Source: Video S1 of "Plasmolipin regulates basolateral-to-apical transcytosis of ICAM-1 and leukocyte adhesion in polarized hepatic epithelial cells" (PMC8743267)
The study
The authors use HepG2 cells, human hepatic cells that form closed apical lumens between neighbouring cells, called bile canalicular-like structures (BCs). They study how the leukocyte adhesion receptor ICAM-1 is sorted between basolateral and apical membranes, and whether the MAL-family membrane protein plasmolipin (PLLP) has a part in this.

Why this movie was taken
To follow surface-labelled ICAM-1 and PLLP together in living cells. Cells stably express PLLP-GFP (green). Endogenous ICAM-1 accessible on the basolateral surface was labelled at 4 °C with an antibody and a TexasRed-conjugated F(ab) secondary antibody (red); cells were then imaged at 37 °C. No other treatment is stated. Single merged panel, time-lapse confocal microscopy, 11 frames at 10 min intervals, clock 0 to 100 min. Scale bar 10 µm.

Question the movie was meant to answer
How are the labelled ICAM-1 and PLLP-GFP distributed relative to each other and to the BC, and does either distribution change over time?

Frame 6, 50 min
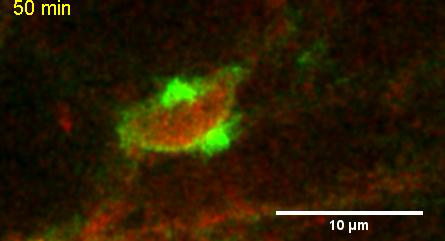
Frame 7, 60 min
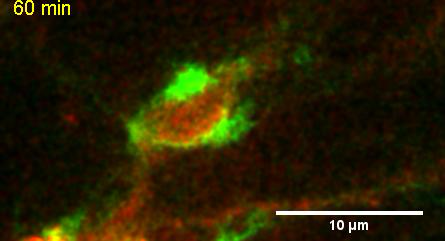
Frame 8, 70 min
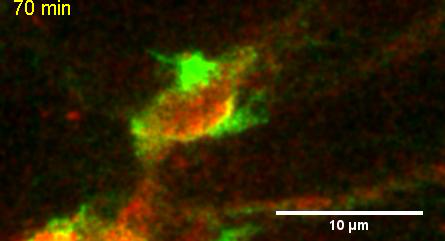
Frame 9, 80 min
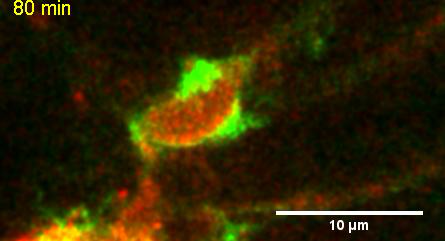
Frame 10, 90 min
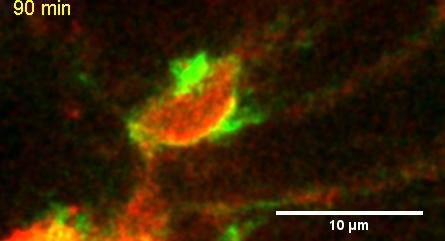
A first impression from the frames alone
ICAM-1 enrichment is one-sided, favouring one face of the shared lumen. Seen: the strong ICAM-1 rim and its seam with PLLP form along the lower side and curve. The opposite long side, which carries the larger PLLP cluster for most of the later frames, shows no comparable ICAM-1 rim. Known: each face of a BC belongs to a different cell, so the faces can be supplied independently. Inference: the cell between the BC and the ICAM-1-rich distant border may deliver or retain more receptor than its partner, because it started with more labelled membrane, transcytoses faster or has more microvilli on that face. A larger PLLP cluster does not predict more apical ICAM-1 on its side. A tilted lumen, seen edge-on on one side and obliquely on the other, could look the same.

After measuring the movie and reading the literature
One lumen edge gathers more ICAM-1 signal
In the one HepG2 lumen that could be scored, the adhesion receptor ICAM-1 arriving from the outer membrane looks brighter along one edge than the opposite edge, but whether this reflects unequal supply by the two cells or just the lumen's shape in the optical section is untested.

What is missing comes first. To say that one cell supplies more ICAM-1 one needs the lumen in 3D, a marker for which cell owns each face, and many lumens. None is available: one lumen (1 of 1) can be scored, so the cause is untested.

What is seen: as ICAM-1 arrives, a brighter red band lies along the lower side and curve. Comparing equal depths inside both edges, the lower side is brighter at 70 of 78 positions from 50 to 100 min, against 43 of 65 at 0-40 min (neighbouring positions are not independent). Median ratios are 1.29, 1.12, 1.49, 1.09, 1.38 and 1.32. Two of six late frames, 60 and 80 min, do not exceed the early range. Away from bright PLLP the bias remains in five of six late frames, so colour loss beside saturated green is not the main cause. A weaker upper red peak is present by 90-100 min and the lower rim clips. An earlier rim-maximum test was biased, already favouring the lower side before a rim was visible.

The optical section is not constant. S1 and S2 are crops of one field; after registration they differ at 0-30 min but are almost the same image from 60 min. The published 60 and 100 min panels differ from S1 at those times. At time zero the upper PLLP edge moves inwards about a micrometre between stacks, by eye, while the lower edge moves less. A sloping upper wall could therefore dilute its rim. This is inferred, and evidence goes against it too: at 0-30 min the lower red edge was the wider one; the paper's greyscale frames in another apparent plane keep the brighter lower edge; and XZ views of two other lumens look upright.

Uneven microvilli are a plausible alternative, since transported ICAM-1 sits on them in the paper's electron micrographs. Unequal supply also survives. Coarse asymmetry in the S3 and S4 lumens is similar, so unevenness as such may be ordinary.

Fig. 3e displays this same edge as ICAM-1/PLLP overlap without discussing sidedness, and six searches found no report of unequal arrival on two faces of a canaliculus. What is new is a side-to-side number in one lumen. I put section geometry at 45%, uneven microvilli at 27%, unequal supply at 23%, compression at 5%. The claim that PLLP cluster size fails to predict ICAM-1 cannot rest on one lumen with saturated clusters.

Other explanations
A. Uneven microvilli or folding, equal supply: about 27%. FOR: transported ICAM-1 lies on dense microvilli in EM (Fig. 1e, S4b). AGAINST: none marked in this movie.
B. Greater supply or retention by the lower cell (the first reader's reading): about 23%. FOR: bias in two apparent planes, 70/78 late positions, also away from PLLP; an ICAM-1-rich border lies below. AGAINST: no cell boundaries; that border may serve another lumen; no carriers followed; HepG2 lumens can be shared by 2-4 cells; similar coarse asymmetry in S3 and S4 lumens.
C. Colour compression beside the saturated PLLP cluster: about 5%. FOR: block noise there. AGAINST: a check, and greyscale panels.
'A larger PLLP cluster does not predict more ICAM-1' rests on 1 lumen with two saturated clusters; not supported as a general statement.

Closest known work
Nearest: PMC8743267 (source; opened in passages and figures). Same lumen and same bright edge shown in Fig. 3e; what is left is only the numerical side-to-side comparison in one lumen.
PMC11006420 (opened in passages): same receptor in HepG2 canalicular microvilli; no side-to-side comparison found.
PMC8637150 (opened in passages): HepG2 lumens shared by two to four cells; no unequal delivery found.
PMC3866089 (abstract only): unequal inheritance of apical membrane at division, a different asymmetry.
PMC8329733 (abstract only): apical bulkheads, a structural source of uneven lumen membrane.
Six searches (26-28, 34-36) found no report of unequal cargo arrival on two faces of one canaliculus; open-access title/abstract search only.

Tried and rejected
- 'Artefact' as a firm verdict: withdrawn, because early edge widths go against constant tilt and the bias remains away from bright PLLP.
- Rim-maximum sign test: biased, already 25/28 positive at 0-30 min; replaced by fixed-depth means (41).
- S2 as a replicate: same lumen, and late frames share the plane (21, 37).
- Codec loss as main cause: rejected (23, 41).
- Octants in S3/S4: actin masks, some empty S4 octants, weak (37).

